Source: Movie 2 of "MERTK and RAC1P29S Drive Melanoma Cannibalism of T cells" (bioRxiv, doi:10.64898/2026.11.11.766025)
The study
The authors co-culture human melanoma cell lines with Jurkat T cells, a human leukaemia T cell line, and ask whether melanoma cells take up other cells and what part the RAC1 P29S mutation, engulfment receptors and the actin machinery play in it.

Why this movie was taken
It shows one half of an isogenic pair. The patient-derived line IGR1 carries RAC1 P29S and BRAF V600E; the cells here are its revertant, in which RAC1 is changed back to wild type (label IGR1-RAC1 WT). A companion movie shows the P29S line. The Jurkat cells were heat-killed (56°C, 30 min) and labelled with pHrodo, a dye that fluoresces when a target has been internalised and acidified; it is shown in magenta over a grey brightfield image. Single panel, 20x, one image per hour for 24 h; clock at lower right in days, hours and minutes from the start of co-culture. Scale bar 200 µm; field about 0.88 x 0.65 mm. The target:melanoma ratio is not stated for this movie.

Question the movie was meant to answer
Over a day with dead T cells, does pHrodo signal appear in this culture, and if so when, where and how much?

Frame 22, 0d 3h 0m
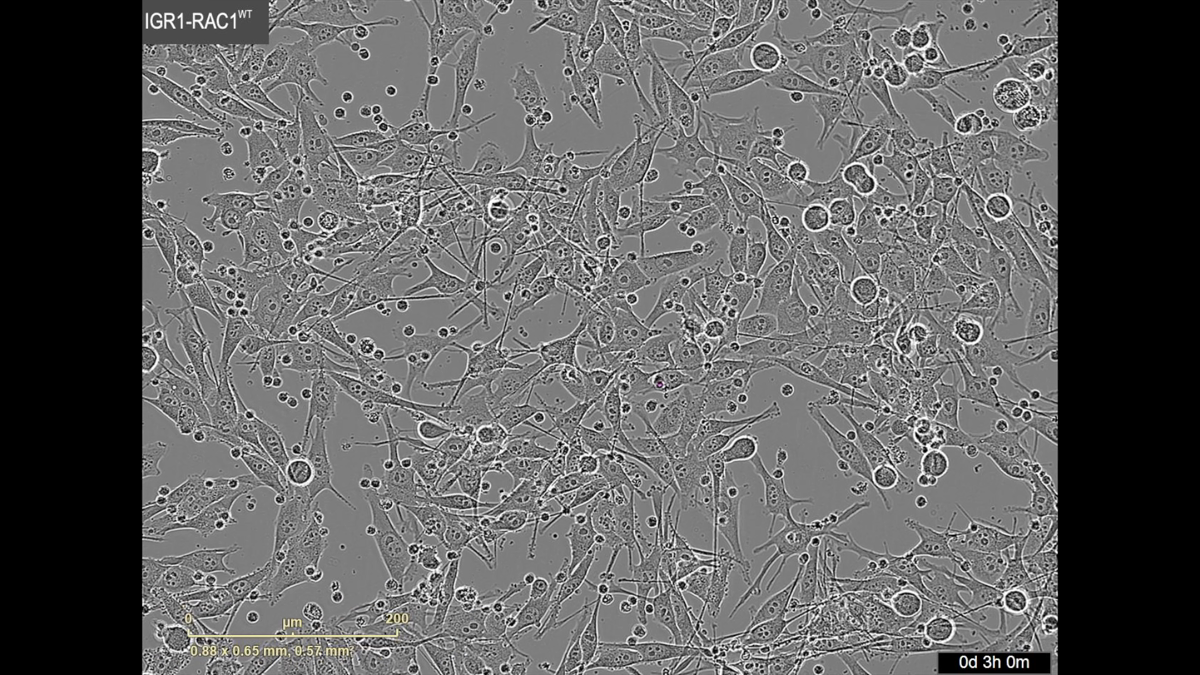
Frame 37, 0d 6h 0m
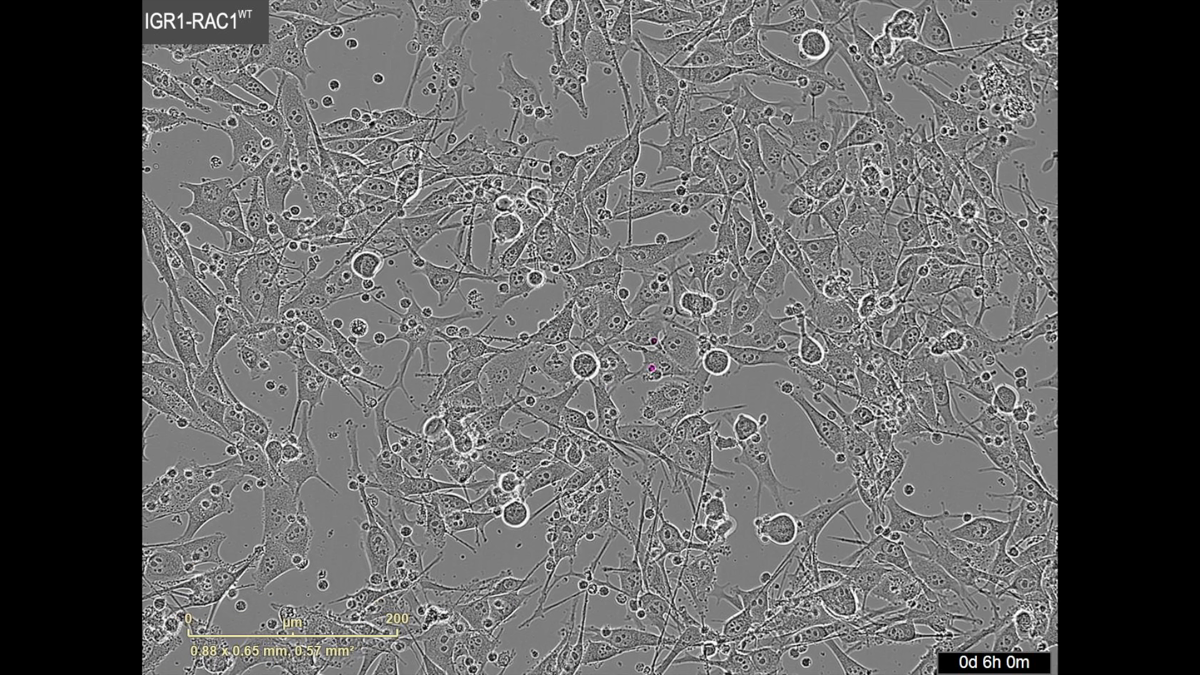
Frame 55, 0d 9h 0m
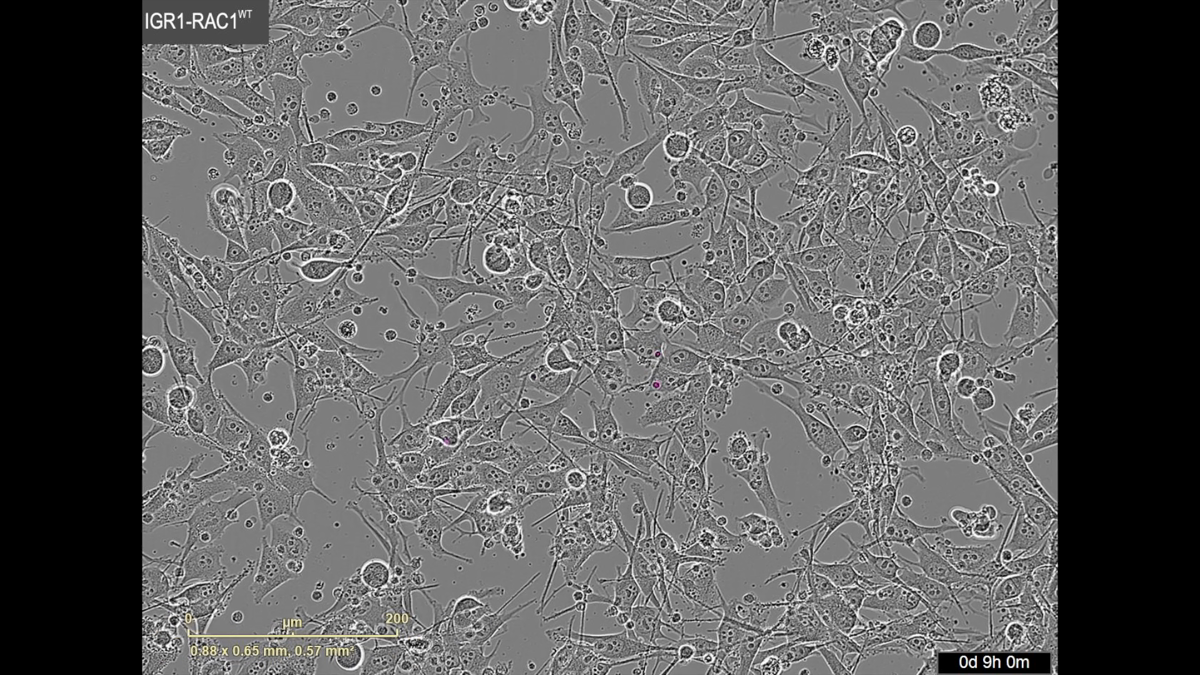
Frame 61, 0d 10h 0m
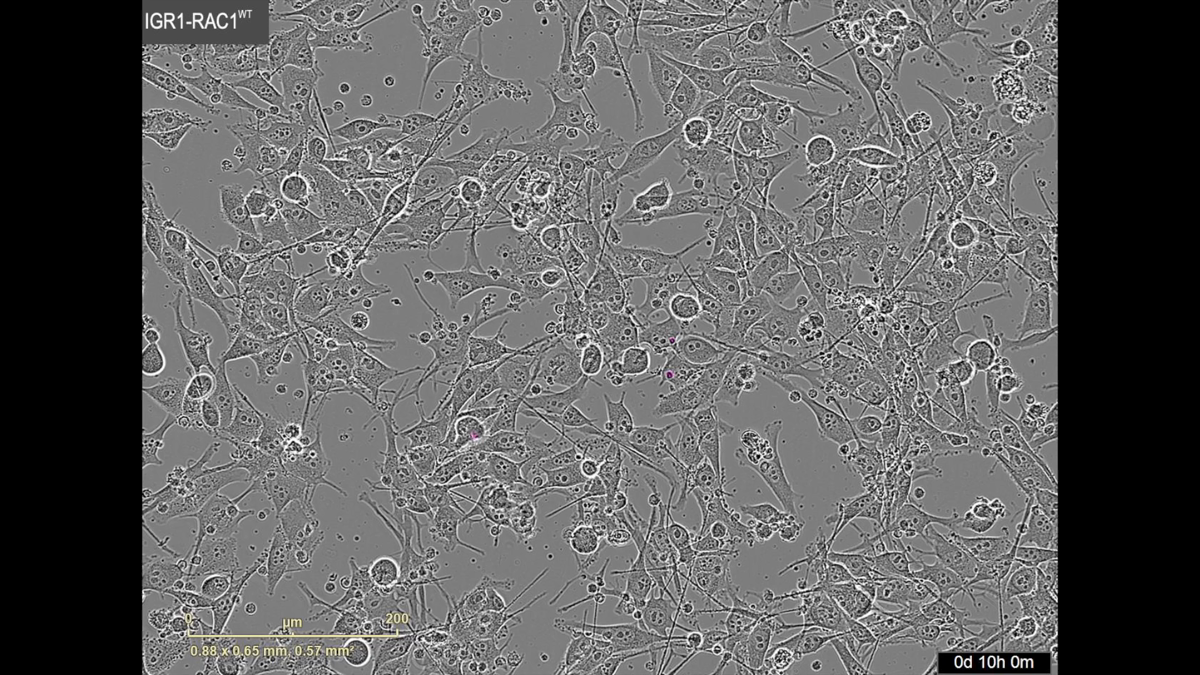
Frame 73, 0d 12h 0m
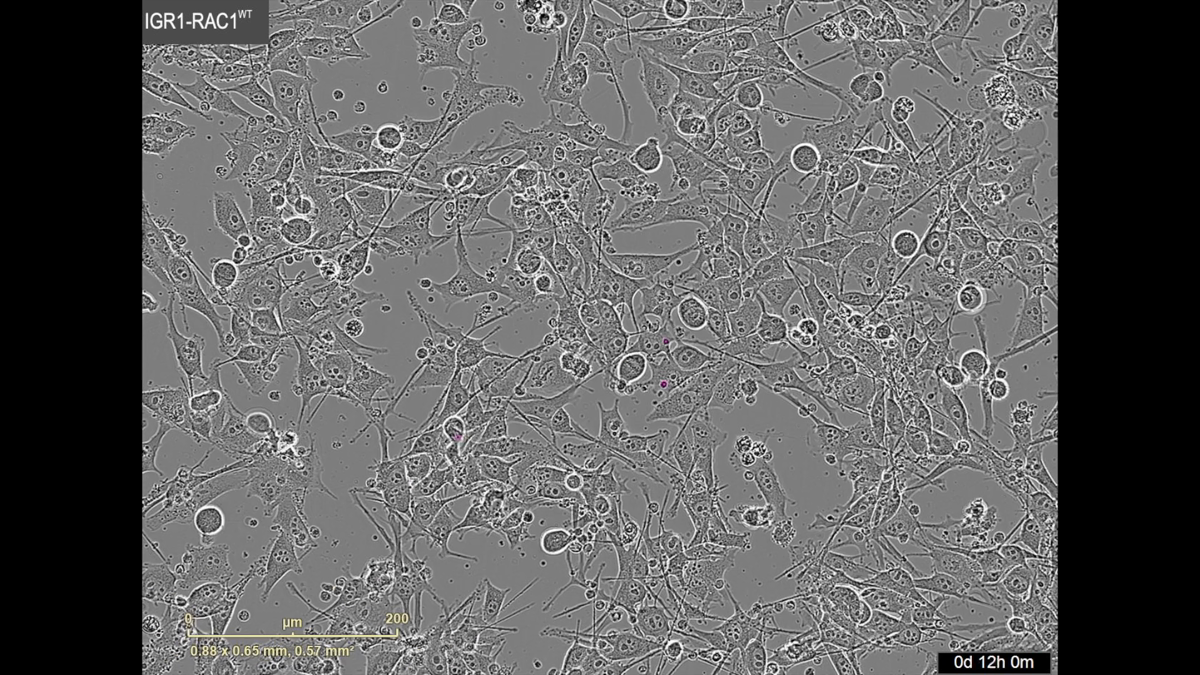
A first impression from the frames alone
Acidified cargo tends to appear in melanoma cells that are rounded or have just respread. Seen: the first host was round with a corpse-like body at its margin at 2 h and spread with a pHrodo spot at 3 h. The third patch appeared on a rounding cell at 9 h, and the crescent on a compact round body at 15 h that later flattened. The speck beside the gap lay on a round body at 18 h and on a spread cell at 19 h. The speckled site appeared under a row of rounded cells. Only the second central spot clearly appeared in a spread cell. Known: rounding and respreading rebuild the cortex and use Rho-family GTPases. Inference: with wild-type RAC1, the rare uptake may depend on a cell respreading over or around an adherent corpse rather than on cup formation at any time. The sample is about six sites and rounding is common here, so chance is a real alternative.

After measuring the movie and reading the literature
Dead-cell signal often starts beside rounded melanoma cells
The few swallowed-corpse signals in this low-uptake melanoma culture tend to start in places rich in rounded cells, but their start is not clearly timed to a cell rounding up or flattening again, and an earlier study already showed that dividing cells can swallow heat-killed cells.

The decisive test came out against the proposal, so it goes first. If rare uptake depends on a melanoma cell rounding and respreading, rounding should cluster around the hour when pHrodo appears. Ranked against other hours at the same place, the onset hours score 0.62 (12 onsets, z 1.45); 5 of 12 rank top and 2 rank at zero. The same test gives 0.94 for 56 visible round cells and should have had roughly 80% power had half the onsets been time-locked. A smaller share could have been missed, and hourly frames plus the lag between ingestion and acidification weaken any timing test.

The site histories themselves mostly hold. No pHrodo is detected until 3 h, and there are 11 sites by 24 h. Of the reader's six sites, the first central host, the third patch, the crescent and the gap-edge speck were on or followed round bodies; the second central spot began in spread cells, and the speckled site in an elongated cell beside rounded ones. Later sites are mixed.

There is a probable association in space. Halo from rounded cells is above the 80th percentile of corpse-sized controls at 8 of 12 onsets (mean 0.76, z 3.1), and the excess survives crowding matching (0.74, z 2.9). A cruder dark-blob control, contaminated by rounded cells, showed none (0.56). The halo is already high three to five hours before onset, which fits neighbourhoods where corpses, debris and rounded cells gather. A display effect is not supported: spot intensity did not follow halo in 6 tracks, though samples are small.

The P29S movie shows early enrichment too (0.74, n=62), little later, and only a non-significant trend after crowding matching (111 onsets). Nothing here ties the pattern to wild-type RAC1.

The preprint plots total pHrodo area; I found no scoring of host rounding. Its screen holds a partial test: an Aurora A inhibitor lowers uptake in 2 of 5 lines, not in IGR1-P29S, and the WT revertant was not screened.

The nearest paper shows that cells eat 56 C-killed cells about three times more in G2 than in G1, with mitotic hosts. What remains here is a live melanoma example of a possible bias. Seen: location. Untested: mitosis, respreading, internalisation and RAC1 dependence. The claim covers 12 onsets in one field.

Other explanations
(1) Dividing or just-divided cells eat more, about 22%. For: crescent and gap-edge sequences, crowding-matched excess in WT, published G2/M bias, and the preprint's Aurora A inhibitor MLN8237 lowers uptake in 2 of 5 lines, YUHEF and YUROB. Against: timing test; MLN8237 has no significant effect in 3 of 5 lines, including IGR1-P29S; the drug has other effects and arrests cells rather than simply removing rounding, so it is not a clean test, and IGR1-WT was not in that screen. (2) Detection: thick round cells lift cargo above a display threshold, or signal lies over a round body without being inside, about 13%. For: single focal plane, thresholded overlay, short-lived spots. Against: along 6 tracks, spot intensity does not significantly follow halo (Spearman -0.14 to 0.44, all p>0.17; small samples, and only spots above threshold can be tracked). (3) Dependence special to wild-type RAC1, below 5%: P29S early onsets are also enriched; the larger crowding-matched excess in WT cannot be told from field-to-field variation. (4) Acidification lag and hourly frames can hide or fake a timing link; not excluded.

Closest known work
PMC7864402 (opened), nearest: human cells engulf 56 C heat-killed necrotic cells; rate 3.0% in G1, 10.6% in G2; mitotic cells are hosts (25.5% of mitotic cells after nocodazole washout); spherical shape and cytoskeletal plasticity offered as the reason. Same: heat-killed target, non-professional host, rounded/dividing host. Differs: normal cells, homotypic targets, fixed images, no RAC1 pair. Left as new here: only a live, heterotypic melanoma setting with a spatial association, no shown cell-cycle link. PMC5505699 (opened): mitotic entosis; the dividing cell is the one taken in. PMC10453162 (opened): melanoma lines engulf heat-necrotic melanoma cells more in suspension than adherent. PMC7614879 (abstract only): Ras alters mitotic rounding and respreading; no uptake.

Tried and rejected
Whole-frame phase correlation gave false jumps over 200 px; replaced by a search limited to 30 px. First circle finder gave no output; the second traced neurites, so its raw counts were not used, and only strict bright rings from it served as the positive control. The dark-blob control contains rounded cells and is biased toward no effect. The isolated-corpse template left about 9 controls per onset and was biased toward enrichment (0.88); a ring template gave about 63. A check gave no output. Eye scoring was not blind. Tests that could not be run: host cell-cycle stage, inside versus on top, 5-min timing, mitotic block in IGR1-WT, replicate WT fields.

